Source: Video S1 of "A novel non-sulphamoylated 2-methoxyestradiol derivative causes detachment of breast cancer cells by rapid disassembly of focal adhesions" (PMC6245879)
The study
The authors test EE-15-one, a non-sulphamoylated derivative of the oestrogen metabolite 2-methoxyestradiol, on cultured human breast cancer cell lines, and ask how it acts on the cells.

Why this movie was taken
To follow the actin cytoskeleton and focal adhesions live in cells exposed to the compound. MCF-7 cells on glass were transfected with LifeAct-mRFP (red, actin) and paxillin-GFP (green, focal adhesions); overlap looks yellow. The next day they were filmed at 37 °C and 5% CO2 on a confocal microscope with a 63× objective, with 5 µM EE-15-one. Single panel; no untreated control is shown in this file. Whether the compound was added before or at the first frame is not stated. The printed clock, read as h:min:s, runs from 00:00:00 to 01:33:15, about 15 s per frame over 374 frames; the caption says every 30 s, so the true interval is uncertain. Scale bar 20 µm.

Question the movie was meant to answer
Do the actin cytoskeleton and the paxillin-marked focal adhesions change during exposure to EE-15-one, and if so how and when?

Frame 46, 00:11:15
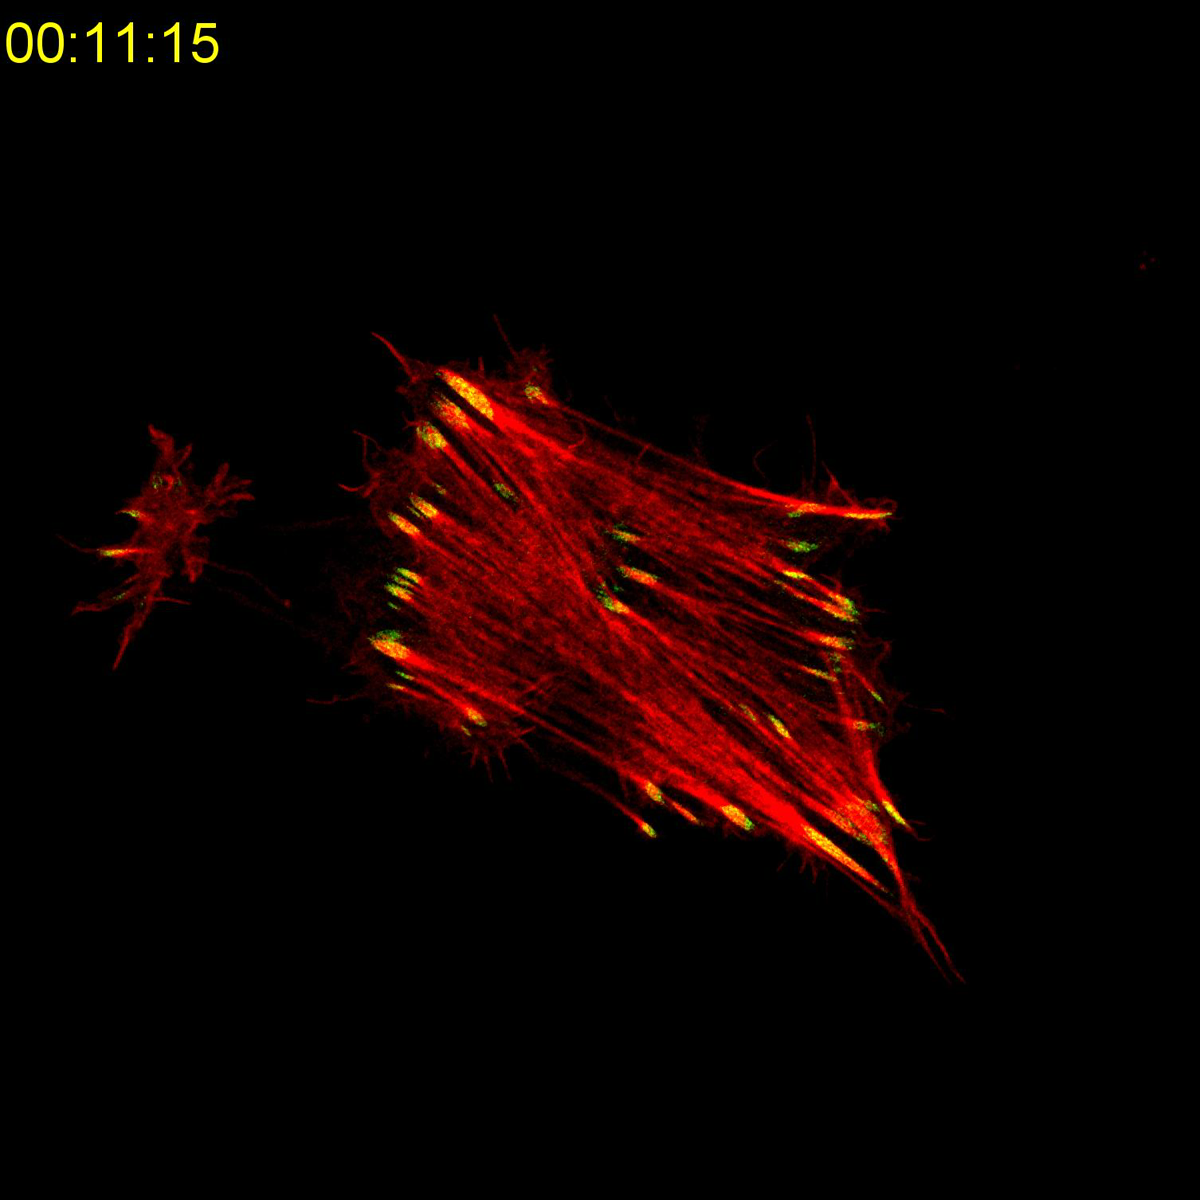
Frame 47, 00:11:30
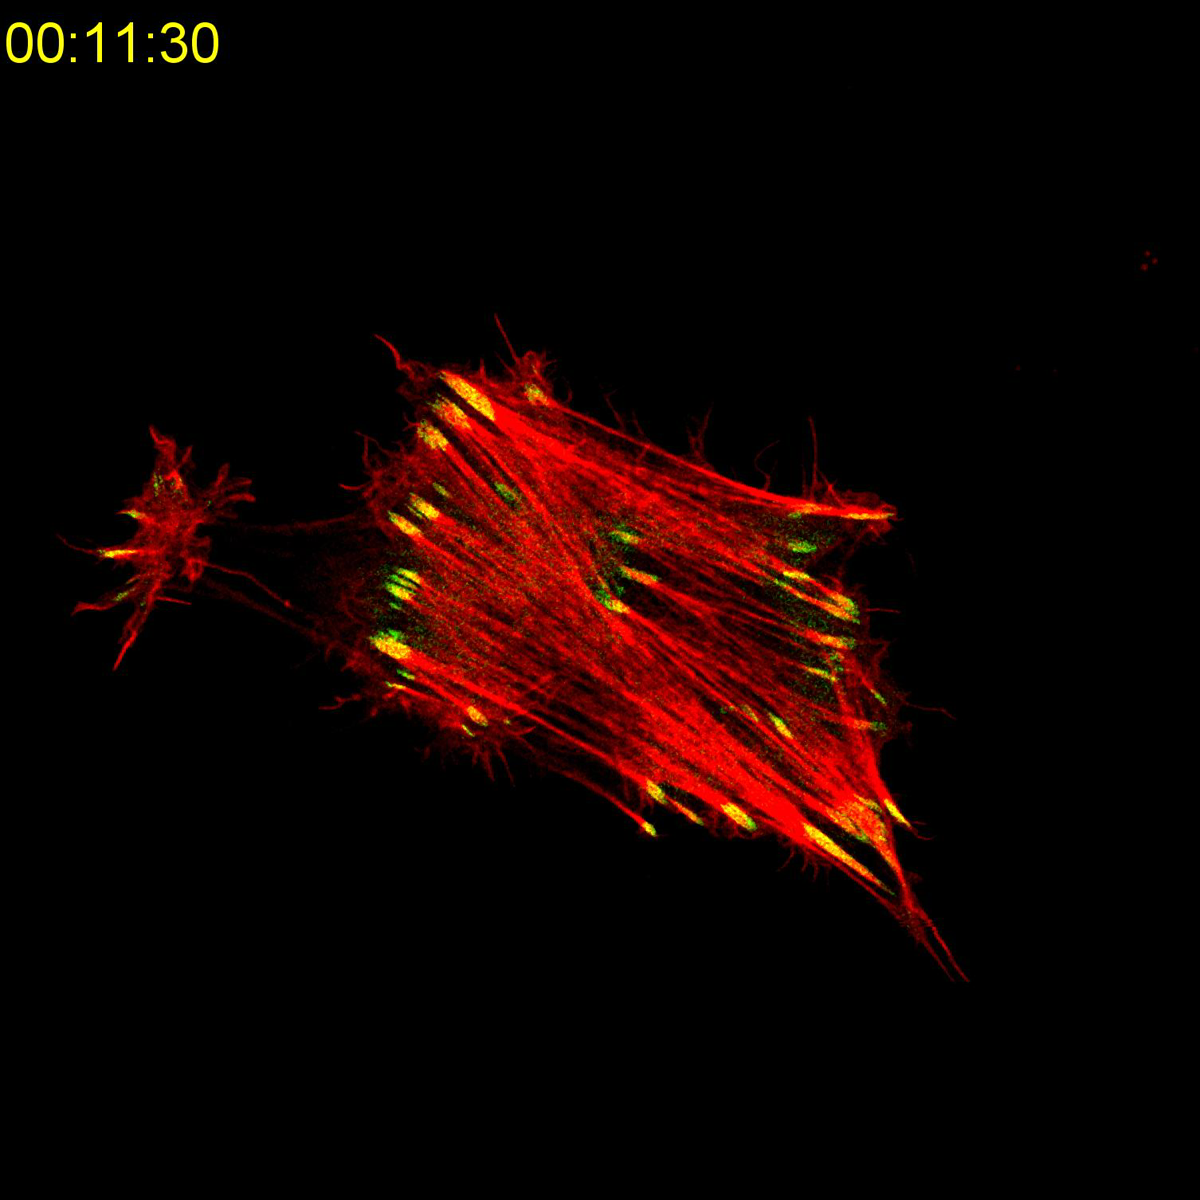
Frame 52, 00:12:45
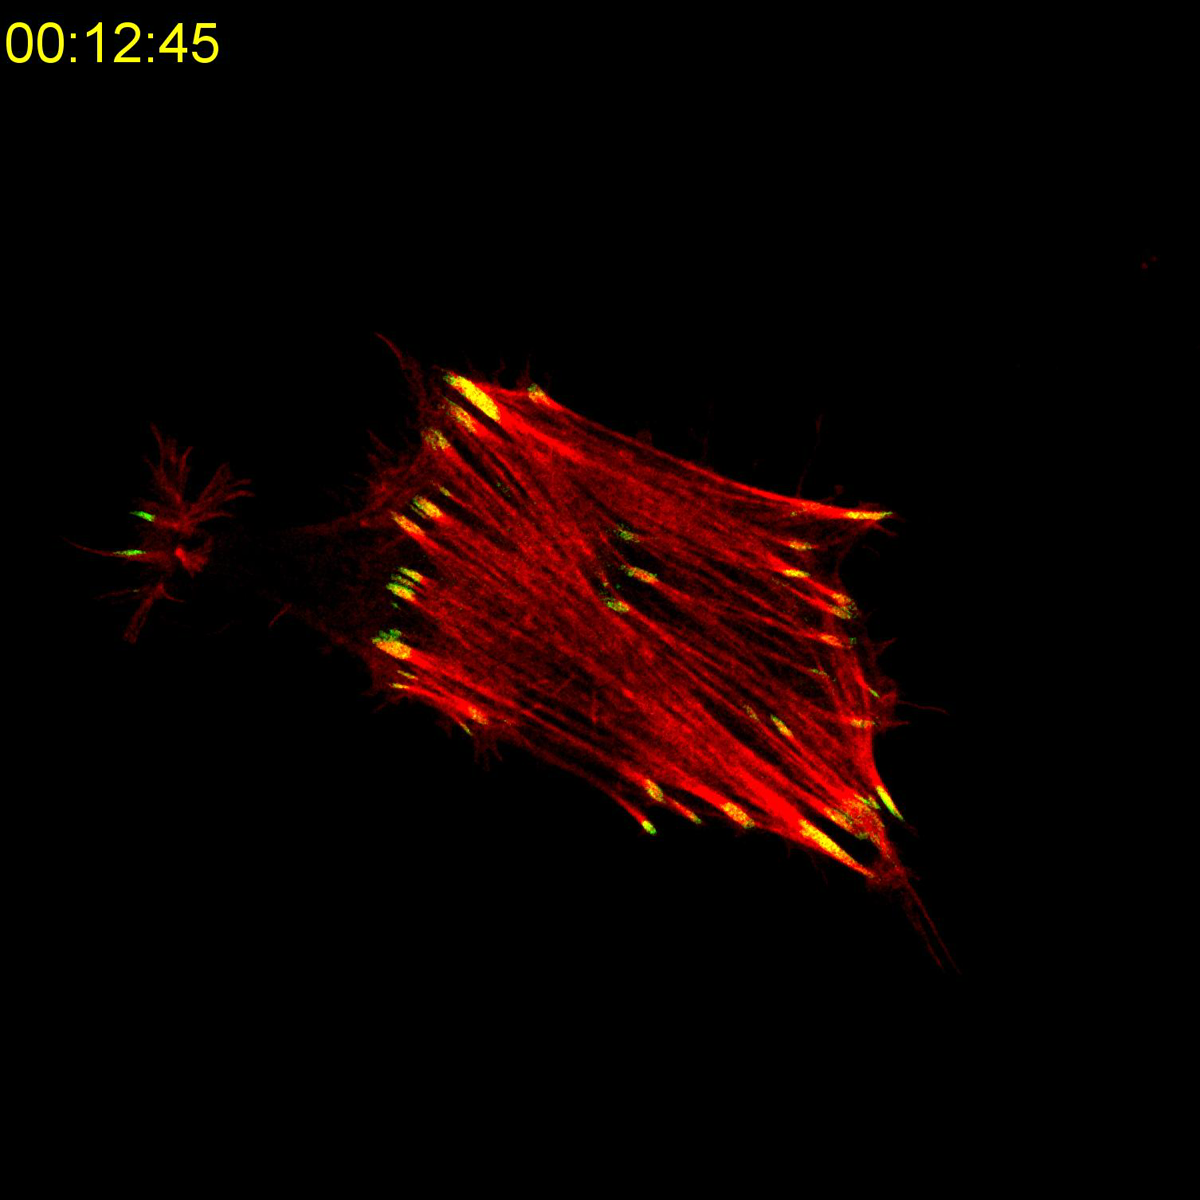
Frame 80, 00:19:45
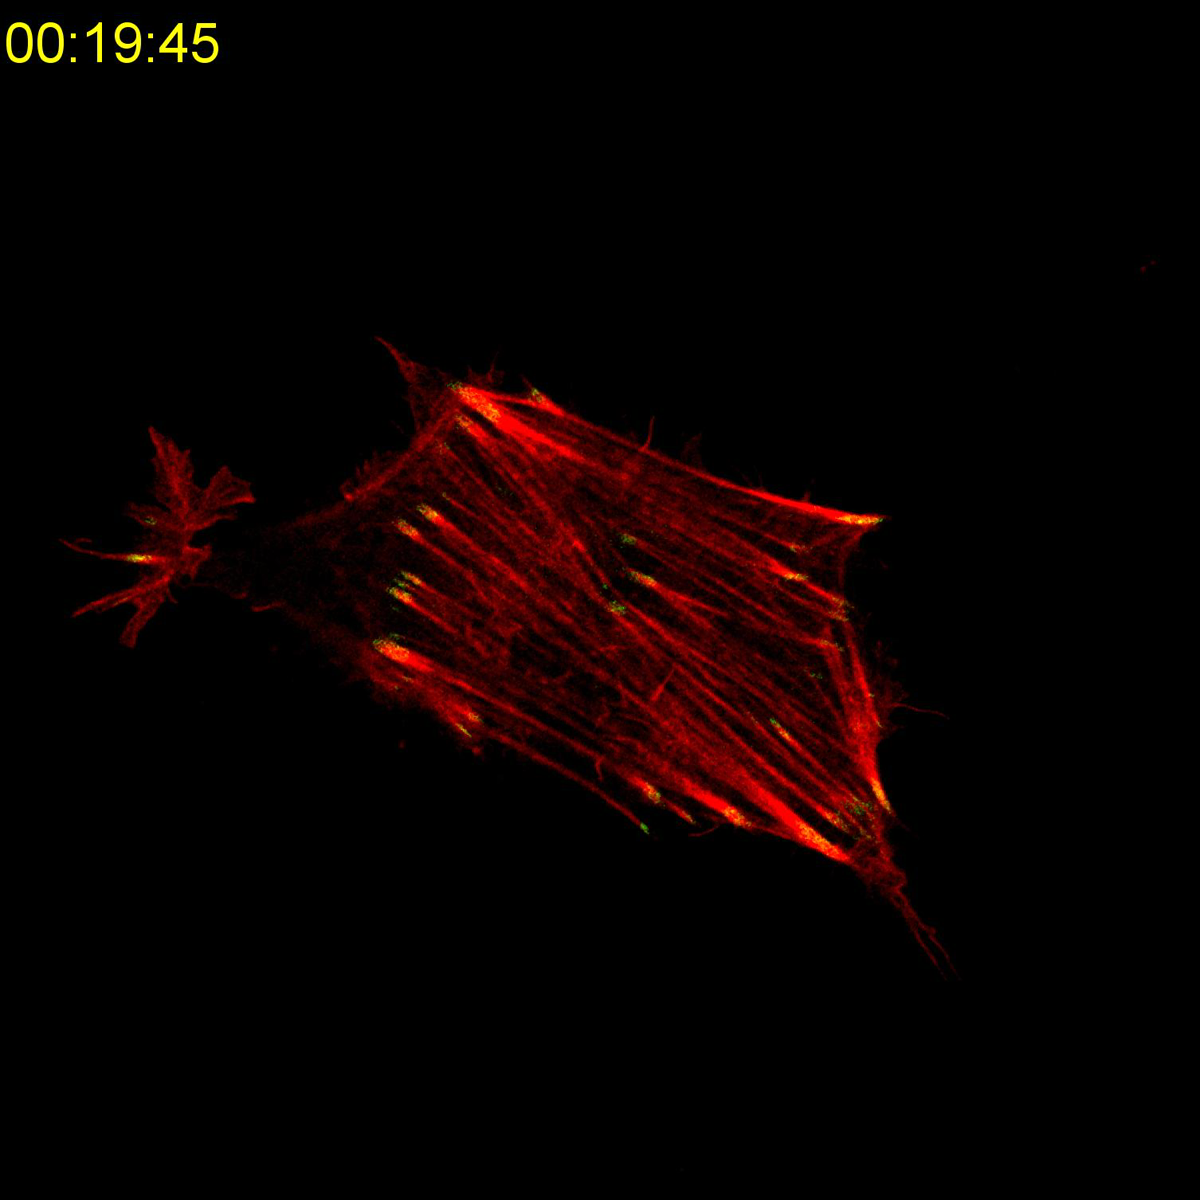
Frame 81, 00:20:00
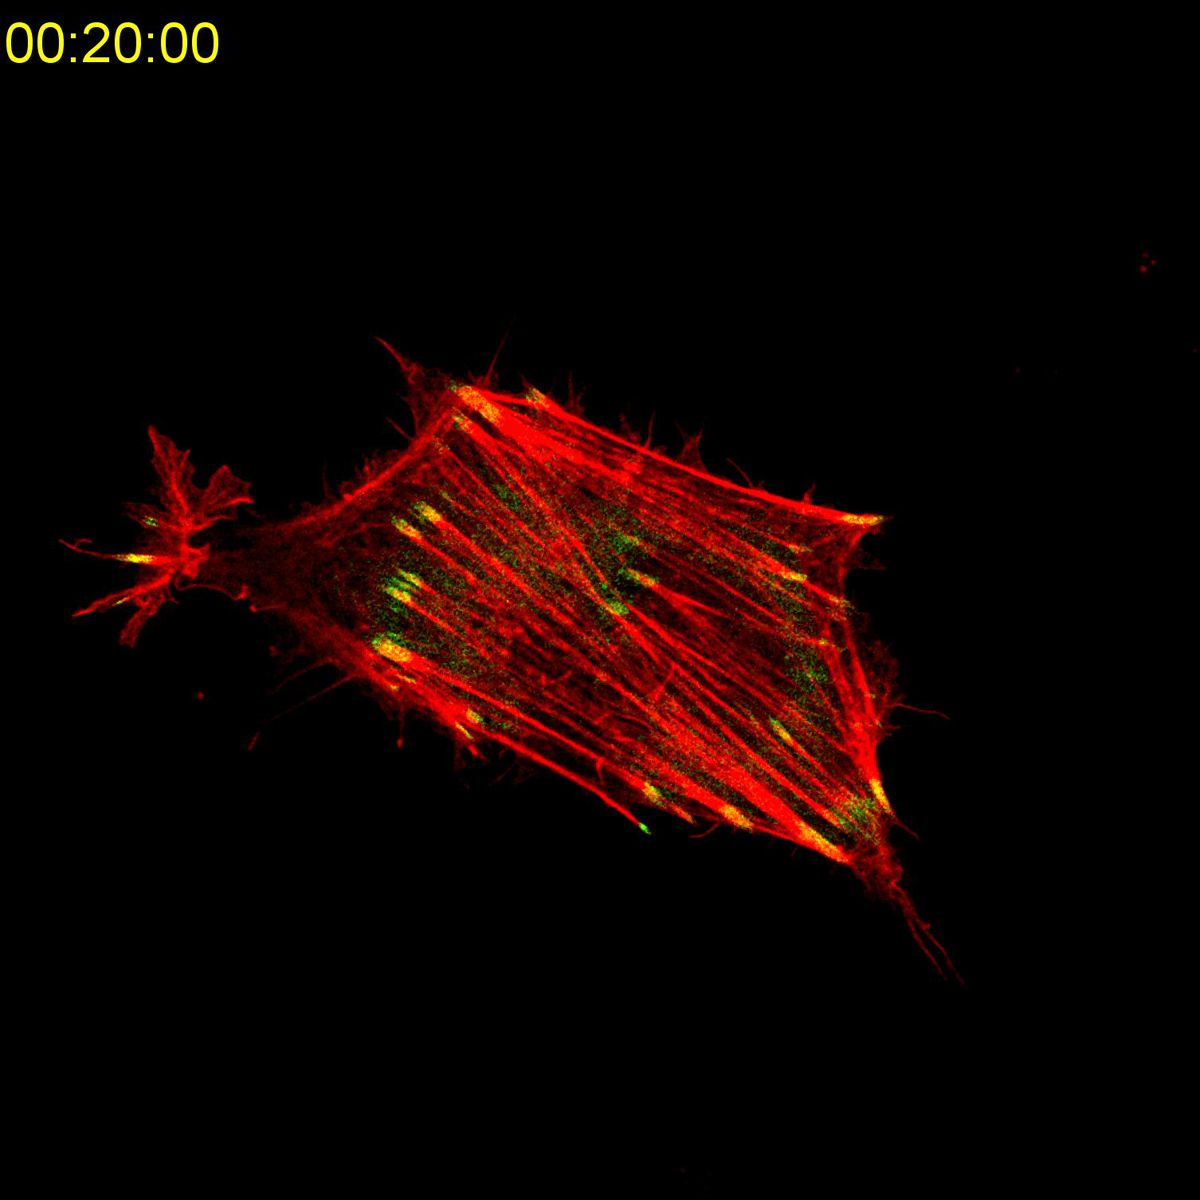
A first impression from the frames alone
The contractile rim starts to assemble before the interior fibres are lost. Seen: thin strands running along the tail-side margin, across the original fibre direction, already link neighbouring plaques at about frames 43-54, while the interior array is still dense. The satellite-facing arc is present by frame 80, both margins are thick by about frames 118-140, and the strongest interior fibre loss follows. Inference: load may be transferred to a transverse perimeter first, making central fibres redundant, rather than the rim being what remains after central dissolution. This order would separate two mechanisms the endpoint cannot. Focus changes alter apparent rim thickness, so the order needs measurement.

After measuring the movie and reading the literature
Edge cables thicken before thick inner cables go
In the one filmed cell, actin cables thickened along both of the two edges measured before the thick inner cables were lost, but the cell's anchor points and inner actin were already declining over the same minutes, and nothing in the film tests whether the edge takes over the load.

First, what could not be tested: load transfer needs force measurement or cutting of the rim, and a drug effect needs a control film. This is one cell, and the two margins lying across its fibres.

At both margins the order of thick bundles is as the first reader said. Margin alignment reaches half its change at frame 67 on the tail side and 75 on the satellite side; interior fibre alignment at 241. In focus-matched frames the tail ridge signal goes from 3.25 to 5.34 and the satellite side from 1.63 to 3.84 between frames 1-9 and 81-91, while the interior fibre signal goes from 4.93 to 5.77 and falls later; a second matched set agrees. The satellite rim also rises steadily within frames 53-77, a stretch without a join.

Several measurements go against the claim as written. A tail-side strand is as strong at frame 1 as at 43; the one that becomes the rim lies outside it and strengthens mostly after 43. The interior is not intact meanwhile: mean LifeAct drops from 122 to 97 by frames 81-91, with whole-cell dimming and possible bleaching included, and interior plaque area falls to about half. The mesh between fibres clears and leaves the thick fibres standing out. Interior alignment also slips slightly within the early runs.

The film has hidden joins at 48|49, 51|52 and 77|78, where the image changes abruptly while the clock runs on. Order survives them; onset and speed do not.

Two measurements also went against my own first reading, that failing anchors let the edge retract into a rim. The tail and satellite edges do not move inward in step with rim growth, and later move outward; the bottom edge does retract, but later. And at frame 47 right-edge plaques are still whole though the outer strand is gaining. So neither adhesion loss first nor retraction is shown.

What remains, by inference, is a looser account: adhesion weakening, mesh clearing and edge bundling proceed together, and thick interior fibres fade last. Differently regulated central and edge fibres could give this order. The paper reports lowered FAK phosphorylation, and FAK-null fibroblasts keep peripheral but few central fibres, though that would preserve a rim rather than build it. Load transfer stays possible but unsupported.

The paper says only cortical fibres remain at 1.5 h, and its 30-minute still already shows edge bundles beside many interior fibres; it does not state the order. This is a modest refinement, for one cell, of a known pattern.

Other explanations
1) Load passes to the rim and central fibres become redundant (first reader). For: rim bundles lead interior bundle loss at 2 of 2 margins; right-edge plaques still whole at 47. Against: interior plaques (0.88 at 47, 0.48 at 91) and interior mean actin already decline as the rim rises. Its decisive tests, traction force and rim cutting, cannot be run on this film. About 12%.
2) Edge retraction between failing anchors drives the rim (my earlier favourite). Tested, and it came out against: the edge at the middle tail profile stays at 98-103 px except single frames (95-103) through frame 78, upper tail 54-61 px through 91, satellite arc 90 at frame 5, dips to 75 at frames 52-53 and is back at 85-88 by 77-78; later these move outward. Retraction is seen at the bottom edge (67 to 38 px, frames 81-105), later at the top and lower satellite edges. The tail process does narrow at 51-52. About 15%.
3) Ordinary remodelling, phototoxicity or transfection effect: no control film, so not excluded. About 18%.
4) Focus, bleaching or joins producing the order: matched frames and a ratio argue against it, and the satellite rim rises within a join-free run. Missing time or a changed focal plane at the joins was not settled. About 10%.

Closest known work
Nearest: PMC5694213 (passages opened): FAK-null fibroblasts have well-developed peripheral but few central stress fibres; central ones need Rho-kinase, peripheral ones mainly MLCK. Same layout; there a genetic steady state, here a time course. What is left as new: in one EE-15-one-treated MCF-7 cell, two edge bundles grow before thick interior bundles fade.
PMC6245879 (source, Fig. 5, Fig. 2 and passages opened): same cell and end state; order not described.
PMC7415145 (passages opened): Y-27632 disrupts central fibres soon, peripheral ones less. Same differential loss; no rim growth first in the passages read.
PMC8391736 (passages opened): concave contractile arcs along the contour between adhesions in U2OS cells; same form, patterned or gel settings, no drug.
PMC12386929 (passages opened): myosin inhibitors shrink plaques and actin goes to the extreme periphery, but peripheral arcs are greatly diminished; differs from the thick edge bundles here.

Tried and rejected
Edge retraction as the driver: edge position measured on seven profiles; the tail and satellite edges did not move inward in step with rim growth, so I lowered it. Adhesion loss first: not shown; right-edge plaques are whole at frame 47. Raw brightness: dominated by focus drift and refocusing; plaque area within run 5-46 falls to 0.59-0.79 yet recovers on refocusing at 47, so within-run plaque trends were not used as biology. Fibre peak counts: rose from 5-9 to 8-14 at 85-91 as the mesh cleared, so not a loss measure. Cell-normalised signals share a denominator, so raw focus-matched values were added. Registration shift as whole cause of the joins: rejected for 51|52 and 77|78. Bleaching was not separated from loss of interior mean signal.

